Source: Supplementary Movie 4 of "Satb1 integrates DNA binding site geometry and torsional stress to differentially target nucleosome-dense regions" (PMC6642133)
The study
The authors use live-cell single-molecule imaging and sequencing to ask how Satb1 selects its targets in the genome. They compare full-length Satb1 with shortened versions lacking some or all of its DNA-binding domains (CUT1, CUT2 and a homeodomain).

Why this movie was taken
It is one of four matching movies, one per construct. This one shows N, the N-terminal dimerization part without the DNA-binding domains, fused to eGFP. The cells are most likely MCF-10A human breast epithelial cells, which lack native Satb1; the movie's own description does not name them. Imaging is HiLo-TIRF at 20 Hz and 37 °C. Left: the fluorescence image, apparently in inverted grey, so eGFP signal looks dark; blue circles appear to mark tracked particles. Right: the corresponding trajectories on white. In the tracking, jumps between frames were limited to 0.25 µm. The printed clock runs from 0.0 to 40.0 s; scale bar 2.0 µm.

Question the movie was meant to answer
How do single molecules of this construct move, and how long does each remain trackable?

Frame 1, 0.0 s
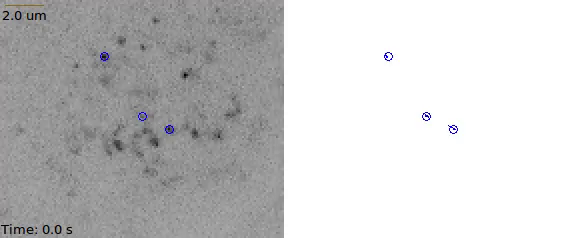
The N fragment of Satb1 is moving through what is probably a single nucleus, and most of it does not appear to be held in place. Full-length Satb1 is a chromatin organiser: its N-terminal part joins it to other Satb1 molecules, while CUT1, CUT2 and the homeodomain contact AT-rich DNA. N keeps the first ability and loses the second, and if the cells are MCF-10A, no native Satb1 is present for it to pair with and be carried to DNA. The movie therefore tests how much chromatin engagement remains without direct DNA binding.

The eGFP signals fall within a patch roughly 10 µm or more across, consistent with a nucleus, although no envelope is visible. A few N molecules, or small groups of them, form compact spots, as expected if they barely move during one exposure of up to 50 ms. Many others are smeared, probably because they diffuse within that time, though some may be out of focus or overlapping.

Only three particles are circled, one of them very faint, and their paths are short. The 0.25 µm jump limit favours slow molecules, so fast N is under-counted. A track can also end by bleaching or by leaving focus, so its length is not simply a binding time.

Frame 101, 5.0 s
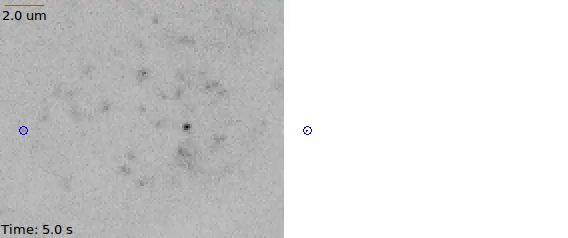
Most N fragments keep moving through the nucleus, but at least six are held long enough to be tracked, one after another. The remaining spots and smears are rearranged at nearly every sampled moment, as expected for proteins that diffuse in and out of the thin illuminated layer.

The faint signal tracked at the start keeps its place to about 1.1 s. Two others pause for about 0.4–0.5 s around 1 s, and one for about 0.5 s from 2.4 s. Near the top of the nucleus a signal stays at one site from about 1.6 to 3.5 s, tracked for only 0.8 s of it. A strong, compact one stays within about 0.1 µm from 3.3 to 4.6 s, then disappears through release, bleaching or loss of focus. Inert eGFP tetramers diffuse in nuclei at about 20 µm²/s (PMC2660426), so something probably held these molecules: a chromatin-bound partner protein, or membership of a slow N oligomer. The bright spot at 5.0 s lies elsewhere and is a different particle.

The circled signal just outside the nucleus stays almost in place from about 0.9 s, in several broken tracks. It lies at the tip of a fixed, elongated structure and is probably cytoplasmic or stuck to the glass, so it should not count as DNA binding.

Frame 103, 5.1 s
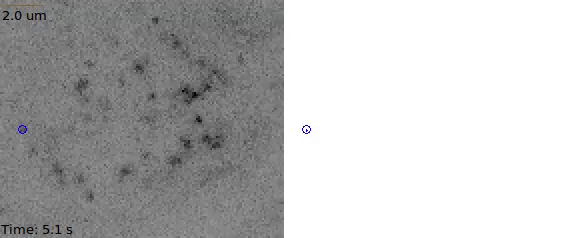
The strong, compact N signal near the middle of the nucleus lasts no more than a moment: its site is empty at 4.9 s and again by 5.1 s. A weaker spot lies about 0.7 µm away. If it is the same molecule or oligomer, it moved at roughly 1 µm²/s, and the 0.25 µm limit would probably have cut its track. That is mobile, but much slower than the roughly 20 µm²/s of inert eGFP tetramers in nuclei (PMC2660426), so such a molecule would be slowed by contacts or by its size rather than freely diffusing. Bleaching or loss of focus, with a different molecule appearing nearby, fits equally well. Either way, a sharp spot in one frame is not evidence of binding.

Most other N signals are rearranged too, as expected for protein without its DNA contacts. A faint one at the lower margin reappears within roughly 0.1 µm, but so short a match could be chance. Another, at the upper margin and probably just outside the nucleus, is no chance match, because it has been in the same place since 0.0 s. The seemingly stronger smears probably reflect display rescaling once the brightest spot had gone, not more protein.

The circled particle outside the nucleus shifts only about 0.1 µm, as a slow, probably non-nuclear particle would.

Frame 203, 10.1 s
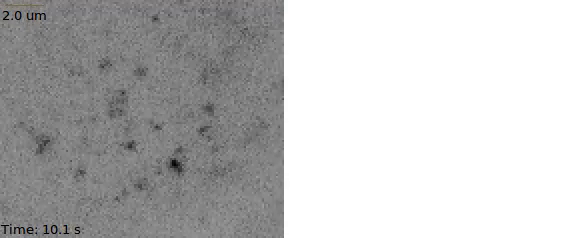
Most N fragments keep exchanging within the nucleus, but two are held well over a second and others for less. One tracked from 5.4 to 6.7 s stays within about 0.1 µm and then vanishes at once; another, at the upper nuclear edge, is tracked from 6.1 to 7.3 s. A third is followed for 0.4 s, and three in the same flank for 0.4 s each up to 8.1 s. Holds of this length need an anchor, probably a chromatin-bound partner or a slow oligomer, and the abrupt loss fits release, bleaching or departure from focus of one molecule or small complex.

None is circled from 8.2 to 10.1 s, yet a faint signal near the lower nuclear edge occupies one site throughout from 9.0 s. Empty tracking therefore does not mean nothing pauses. Strong, compact signals at different sites at 6.0, 7.6, 9.2 and 10.1 s are uncircled and probably belong to molecules that leave before a track can form.

The upper-margin particle still has not moved more than about 0.2 µm, and it lies outside the area that N explores, so it is probably cytoplasmic or stuck to the glass. The tracked particle on the opposite, outer side drops out just after 7.7 s, as bleaching of one or a few eGFPs would look.

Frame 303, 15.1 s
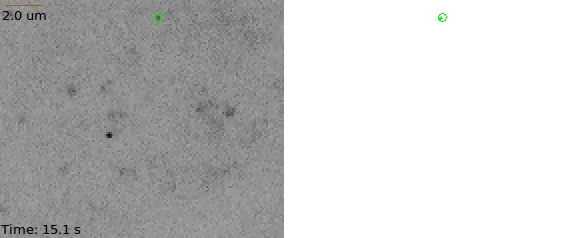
One N signal is held for about four seconds in all while most of the rest keep exchanging. The faint signal near the lower nuclear edge, in place since 9.0 s, stays within about 0.1 µm until about 13.0 s, beside a rounded region that N seems to avoid. It is never circled, so the longest stay so far is missing from the tracks; it could be one well-anchored molecule, a slow oligomer or a small complex. Two other nuclear particles are tracked, for 0.5 s from 10.2 s and 0.4 s from 12.4 s.

A compact spot at 15.1 s lies near a smear seen at 14.2 s, but that site is empty from 14.3 to 14.9 s. It is therefore probably a newly arrived molecule or oligomer, not the earlier one slowing.

The upper-margin particle is tracked from 12.9 to 15.1 s and has kept its place within about 0.2 µm since the start. Its small shift at the end argues against a fixed camera artefact. It lies outside the area N explores, so it suits a cytoplasmic or glass-stuck multi-eGFP particle and is no evidence for chromatin binding.

Many N signals were visible up to 14.2 s; their apparent thinning at 15.1 s, when one bright spot dominates, is probably display rescaling.

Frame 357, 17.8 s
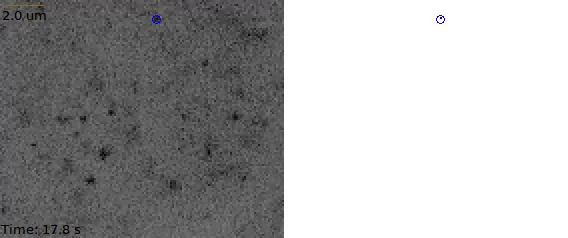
Most N fragments are still diffusing through the nucleus, and no nuclear particle is circled. The compact spot of 15.1 s is gone by about 15.3 s, so any hold there was brief, though bleaching or loss of focus would look the same. Many N signals are back by 16.0 s, supporting display rescaling as the cause of the apparent thinning.

Holding has not stopped, however. One faint, uncircled signal keeps its place within about 0.1–0.2 µm from 16.5 s to about 17.8 s, over a second, as a molecule or oligomer on a chromatin-bound partner might. Others recur within about 0.5 µm in the lower central nucleus from 16.0 to 17.4 s, alternately compact and smeared, which could be a loosely confined oligomer or successive chance arrivals. A faint haze near the lower margin persists without exchanging; it is elongated and lies at or beyond the nuclear edge, so it is probably a cytoplasmic structure rather than nuclear N.

The upper-margin particle is tracked from 16.3 to 16.8 s and again from 17.0 s, within roughly 0.15 µm of its position at 15.1 s. Its tracking is broken while it stays, so track length understates its residence.

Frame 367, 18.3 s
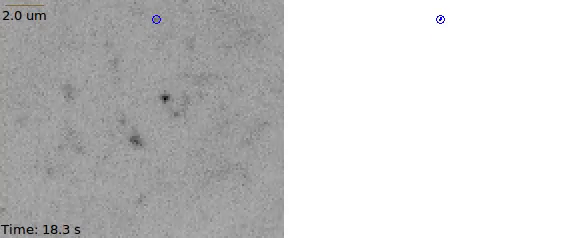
The N fragments are still moving too far between exposures for the tracker to follow. Just above the middle of the nucleus, one strong signal is compact at 17.9 s and drawn out about 0.3–0.7 µm away roughly 0.1 s later. If it is the same molecule or small oligomer, that step suggests about 0.2–1 µm²/s, which would explain why it is uncircled. It is also far slower than inert eGFP tetramers in nuclei, about 20 µm²/s (PMC2660426), so the signals sharp enough to see are probably N slowed by transient contacts or by oligomerising, while free N mostly blurs away. The compact spot present at 18.3 s is absent from its site at 18.2 s, so it shows no sustained hold.

Near the lower margin, N signal recurs within about 0.2 µm from 17.8 to 18.2 s, sharp at first and then fainter and smeared, and is gone by 18.3 s. That could be a brief hold and release, or successive passing molecules.

The upper-margin particle is circled at every moment and jitters by only about 0.1 µm in one unbroken track. It still fits a stuck or multi-eGFP particle better than ordinary N.

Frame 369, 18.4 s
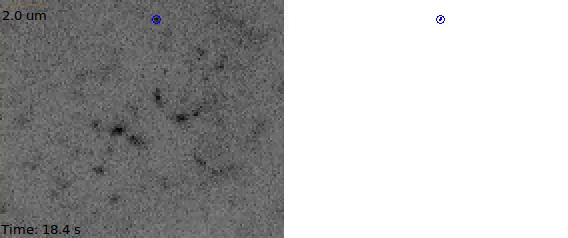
The N fragments mostly keep moving, but one signal in the lower central nuclear patch stays for this brief interval. It lies within about 0.1 µm of its 18.3 s position and is drawn out along the same diagonal. It could be a loosely confined oligomer, two unresolved molecules or a chance replacement. It is uncircled, and so short a stay is weak evidence for binding.

The strong compact spot above it is gone. An elongated signal now lies about 0.35 µm away, and if this is the same molecule or oligomer, the step suggests diffusion of roughly 0.3–0.7 µm²/s, slower than freely diffusing N might be but not held. Another strong signal appears about 1 µm from the persistent one, either arriving from nearby or entering focus.

More N signals seem visible, probably because the display rescaled when the brightest spot weakened. The upper-margin particle remains circled and essentially still, extending its track without changing its reading.

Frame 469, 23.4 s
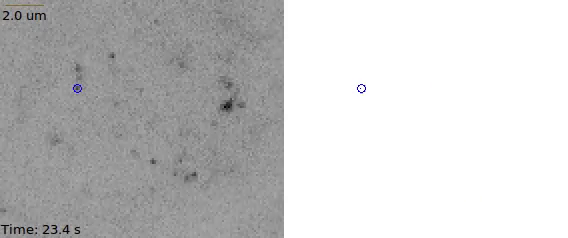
One N signal is held near the lower margin of the nucleus, the first nuclear particle to be tracked since 12.8 s, while most of the rest keep diffusing and exchanging. It is present at its site from 21.8 to 23.1 s, about 1.3 s, and is tracked from 22.1 s within about 0.15 µm. By 23.2 s that site is empty. If it is one molecule or oligomer, it stayed far longer than free diffusion would allow, probably through a chromatin-bound partner. Release, bleaching or loss of focus could each have ended it. This resembles the holds of about 1.3 s early in the movie, so brief engagement without the DNA-binding domains is uncommon but recurrent. A second, fainter and uncircled signal in the lower nucleus also settles at one site by about 23.0 s.

The lower central signal that persisted to 18.4 s is gone by 19.2 s, giving no sign of lasting binding. The nuclear particle circled at 23.4 s has almost no path yet.

The upper-margin particle stays put, but its tracking lapses from 18.4 to 21.4 s and breaks again at 22.0 s, so counting tracks would split one long stay.

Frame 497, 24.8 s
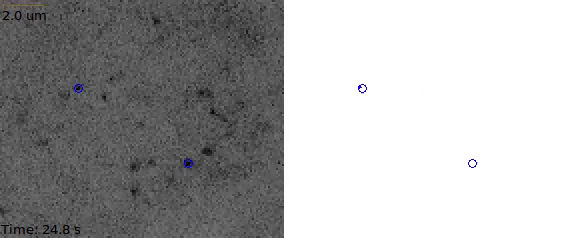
Several N fragments are now held at the same time for one to two seconds, while most others keep exchanging. The nuclear particle that had almost no path at 23.4 s is still there at 24.8 s, having jittered by only about 0.2–0.3 µm; its signal persists at 24.3 s while its circle disappears, so one stay of about 1.5 s is split into two tracks. A second N signal, in the lower nucleus, stays within about 0.1–0.2 µm throughout from 23.4 to 24.6 s and is weaker by 24.8 s, though circled only from 24.1 to 24.6 s. Nearby, a third recurs within about 0.15 µm from about 24.3 s and is circled only at 24.8 s.

Such overlapping holds are unlikely for free diffusion. They probably reflect binding through chromatin-associated partners or slow oligomers, although replacement by another molecule is possible. The tracker catches only part of each, so brief holding is uncommon but under-recorded. The upper-margin particle remains in place, circled only from 23.9 to 24.3 s.

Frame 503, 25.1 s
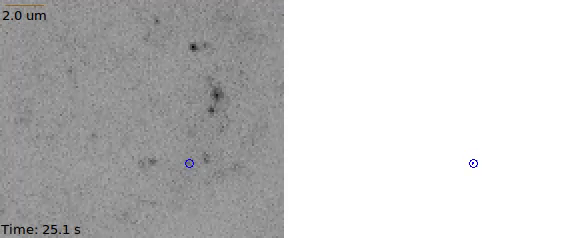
One of the overlapping holds ends while others continue. The particle followed from 23.3 s is gone from its site by 24.9 s, a stay of about 1.5 s if it was one molecule or oligomer; release, bleaching or loss of focus could each have ended it. The lower-nuclear signal that had weakened at 24.8 s is back at its site at 24.9–25.1 s, uncircled, so its stay at that site, since at least 23.0 s, now exceeds two seconds with a brief dimming, as blinking or replacement could produce. The third keeps within about 0.1 µm and its path grows; by 25.1 s its signal looks faint in its circle, but mainly because a brighter spot now sets the display, and it is still held.

Above the lower patch, two strong N signals each stay within about 0.1 µm from 25.0 to 25.1 s, uncircled, too briefly to call binding. Another, beside the tracked particle, shifts about 0.3–0.4 µm and back, as a loosely confined oligomer or successive molecules might. Near the top, a compact signal may step about 0.5 µm between exposures, consistent with diffusion of roughly 1 µm²/s and too far to be linked. The upper-margin particle persists, uncircled.

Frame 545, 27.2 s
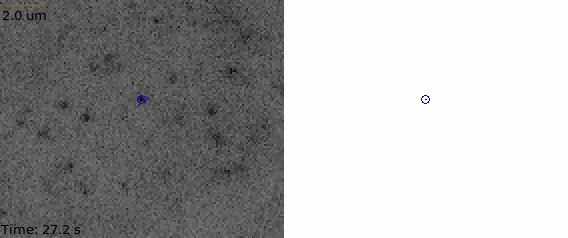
The N fragments still exchange across the nuclear patch, but brief holds recur one after another at different sites. The particle tracked at 25.1 s is gone by 25.4 s, when nothing is circled, and the two strong uncircled signals above the lower patch have also left, so those stays were short.

A signal in the central patch then stays within about 0.1 µm from 25.8 to 26.2 s and is gone by 26.5 s. Another, in the lower patch, keeps its place from 26.2 to 26.8 s, is circled only from 26.5 s, and is absent by 27.2 s. Each stay outlasts what free diffusion would usually allow, so a chromatin-bound partner or slow oligomer is probable, though bleaching, loss of focus or replacement could shape their apparent lengths. The compact signal circled at 27.2 s lies about 0.8 µm from the first site and has too little path to call held.

The upper-margin particle remains, uncircled. Many N signals are still visible, so bleaching has not emptied the nucleus.

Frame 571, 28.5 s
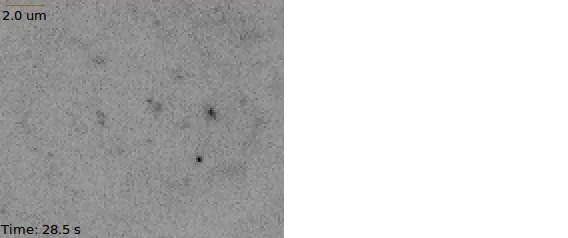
The N fragment gives two more examples of local holding, while most of it keeps diffusing between them. The molecule or small oligomer circled at 27.2 s, which had too little path to judge, stays within about 0.1 µm until 27.6 s as its path grows. By 27.8 s its circle and clear signal are gone, through release, bleaching or loss of focus.

In the same nuclear patch, another N signal recurs within about 0.2 µm of one site from 27.2 to 28.5 s, yet is never circled at the sampled moments. It is faint at 27.4 s and broadened at 28.0 s, so it could be one loosely confined oligomer, perhaps held by a chromatin-bound partner, or successive molecules passing through.

About ten other signals appear at 28.3 s, several of them compact, and few have a clear match at 28.5 s, as expected for protein without DNA contacts. The sharp spot present at 28.5 s is new there. Display rescaling probably explains the sudden thinning. The upper-margin signal remains, faint and uncircled.

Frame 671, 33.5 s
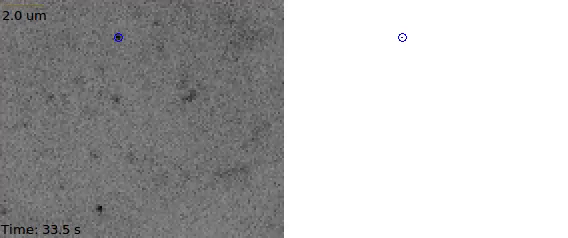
The N fragments keep exchanging across the nucleus, and tracked holding is sparse: between 28.5 and 33.2 s only one nuclear particle is tracked, for about 0.6 s from 30.1 s within 0.1 µm, gone by 30.8 s. Neither of the two strong signals at 28.5 s has a match at its site at 29.4 s, and later strong spots also change site. Brief engagement may be no rarer for each molecule, because fewer molecules are now visible.

About ten signals are present at both 31.0 and 31.8 s, against about thirty per frame at the start, so bleaching has thinned the nucleus to roughly a third without emptying it. The compact particle circled at 33.5 s appeared at 33.3 s. It sits within about 0.1 µm of the edge site where another N signal was tracked from 6.1 to 7.3 s, so the same anchoring point may have been used twice, though chance could produce this.

The upper-margin particle has kept its place within about 0.2 µm since 0.0 s and only fades gradually, yet is circled just around 30.1 and 32.8 s. A slow fade without a single drop favours several fluorophores, as in a stuck or multi-eGFP particle. The lower-margin haze also persists without exchanging and lies at or beyond the nuclear edge, so it is probably not bound N.

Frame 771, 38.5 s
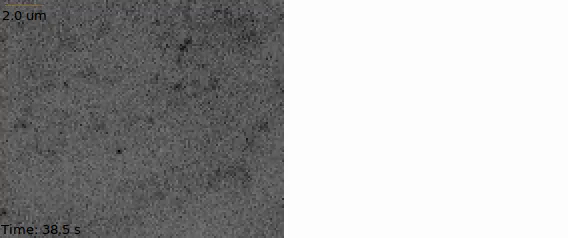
Most N fragments keep diffusing and exchanging, but two are held for a second or more. The particle circled at 33.5 s at the upper nuclear edge stays within about 0.1 µm until 34.3 s, a hold of about 1.0 s, and then vanishes abruptly. Another, in the central nucleus, appears by about 35.4 s, is tracked from 35.7 to 36.4 s, and remains within about 0.1 µm until 36.8 s, strong and compact. Its signal drops out for a single moment at 36.5 s, just where the track ends, and returns at the same place, as blinking of one eGFP or a small complex would look. The stay is therefore about 1.4 s, about twice its track, probably through a chromatin-bound partner or slow oligomer; quick replacement cannot be excluded. Release, bleaching or loss of focus could have ended it.

So brief engagement without the DNA-binding domains has not stopped late in the movie. It remains the minority: the spots at 37.6 and 38.5 s largely occupy new sites.

The upper-margin particle still recurs in place, faint and uncircled. Under ten N signals per frame remain, roughly a quarter of the starting number, so bleaching has removed most but not all of the fluorescent protein.

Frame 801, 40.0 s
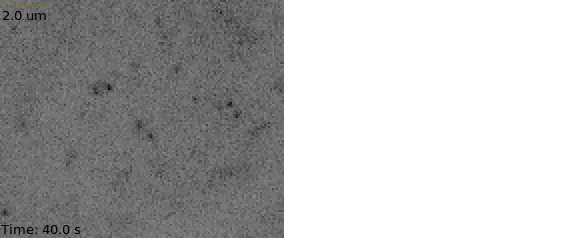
The N fragments end the movie as they began, mostly exchanging, with a few pausing for half a second or longer. One faint signal is already in place at 38.5 s, stays within about 0.1 µm until 39.1 s and is gone by 39.2 s. Another appears at about 39.4 s and still occupies the same site at 40.0 s, when the movie stops. A third, fainter, recurs within about 0.2 µm from 38.8 to 40.0 s but is missing at 39.2 s, as blinking, brief unbinding or replacement could produce. Diffusion at 1 µm²/s would typically carry a molecule 1 µm in 0.25 s, so brief holding through chromatin-bound partners or slow oligomers is probable.

None is circled, so empty tracking at these moments does not mean nothing pauses. The strongest spot at 38.5 s has left by 38.6 s, and those near the lower margin rearrange from 39.0 to 39.5 s, as unanchored protein would. The lower-margin haze, at or beyond the nuclear edge, persists.

Overall, losing the DNA-binding domains leaves N mostly mobile, with uncommon stays, mostly of about a second or less; bleaching, focus loss and tracking gaps prevent reading them as binding times.

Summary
The N fragment of Satb1 keeps the domain that joins it to other Satb1 molecules but lacks the domains that contact DNA. In this movie most N moves through one nucleus about 11 × 9 µm across: only about a third of clear signals have any signal within 0.2 µm 0.1 s later, and a tenth do after 0.8 s, close to chance.

A minority pause. Clear holds last about 1.0–1.6 s, at 3.3–4.6, 5.4–6.7, 6.1–7.3, 21.8–23.1, 23.3–24.8, 33.3–34.3 and 35.4–36.8 s. Faint, largely untracked signals stay longer, one from 9.0 to 13.0 s and one from about 23.0 to 25.1 s. Chromatin-bound partners or slow oligomers probably hold them, though replacement by another molecule is possible. Release, bleaching or loss of focus could end each stay.

Visible N signals fall from about 32 to 8 per frame, so bleaching removes most fluorescent protein without emptying the nucleus. A particle at the upper margin and an elongated haze at the lower margin stay fixed; the particle lies outside the nuclear area, the haze at or beyond its edge.

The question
Largely answered for this cell. N is mostly mobile; apparent steps of 0.3–0.7 µm in about 0.1 s suggest roughly 0.2–1 µm²/s, if each joins the same molecule. Inert eGFP tetramers diffuse in nuclei at about 20 µm²/s (PMC2660426), so the visible spots are probably slowed N, and fully free N mostly blurs away.

About 27 nuclear tracks are drawn, most lasting 0.4–0.7 s and none over about 1.3 s. Apart from tracks already under way at the start, none is shorter than about 0.4 s, so briefer ones were probably filtered out. At 27.2 s a particle is circled early in its 0.6 s track; at 40.0 s nothing is circled. Several stays outlast their tracks or are never circled, so track length is not residence time.

In the matching movies, full-length Satb1 and the version lacking only the homeodomain each give over 200 tracks, some lasting about 10 s, and N-C1 about 180, up to about 7 s. Long tracks therefore go with having at least one DNA-binding domain, though each movie is one example and expression and field size differ.

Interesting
First, brief holds occur without DNA-binding domains, sometimes several at once (23.4–25.1 s). The N-terminal part of SATB1 is known to self-associate and to bind other proteins (PMC10457122), so N may dock on chromatin-associated proteins or form slow oligomers. Confidence that some holding occurs: fairly high; mechanism: low. Test a dimerization-dead N and eGFP alone, with brighter dyes and varied exposure intervals.

Second, the upper-margin particle is seen near one place throughout, including 15.1 s, with broken tracking and gradual fading. Its place outside the nuclear area argues against chromatin binding; it could be a cytoplasmic aggregate, a glass-stuck particle or an autofluorescent body. Confidence that it is unlike ordinary N: high; identity: low. Image a nuclear marker and cells without eGFP.

Third, averaged over the movie, N is sparse in rounded regions about 1 µm across and its signal is stronger in one flank. The regions may be nucleoli, which inert eGFP oligomers also fail to enter freely (PMC2660426), although native SATB1 has been reported at nucleoli in T cells (PMC10457122). The flank may simply be better illuminated or focused. Confidence that N is sparse there: fairly high; that they are nucleoli: moderate. Compare with free eGFP, a nucleolar marker and a DNA stain.

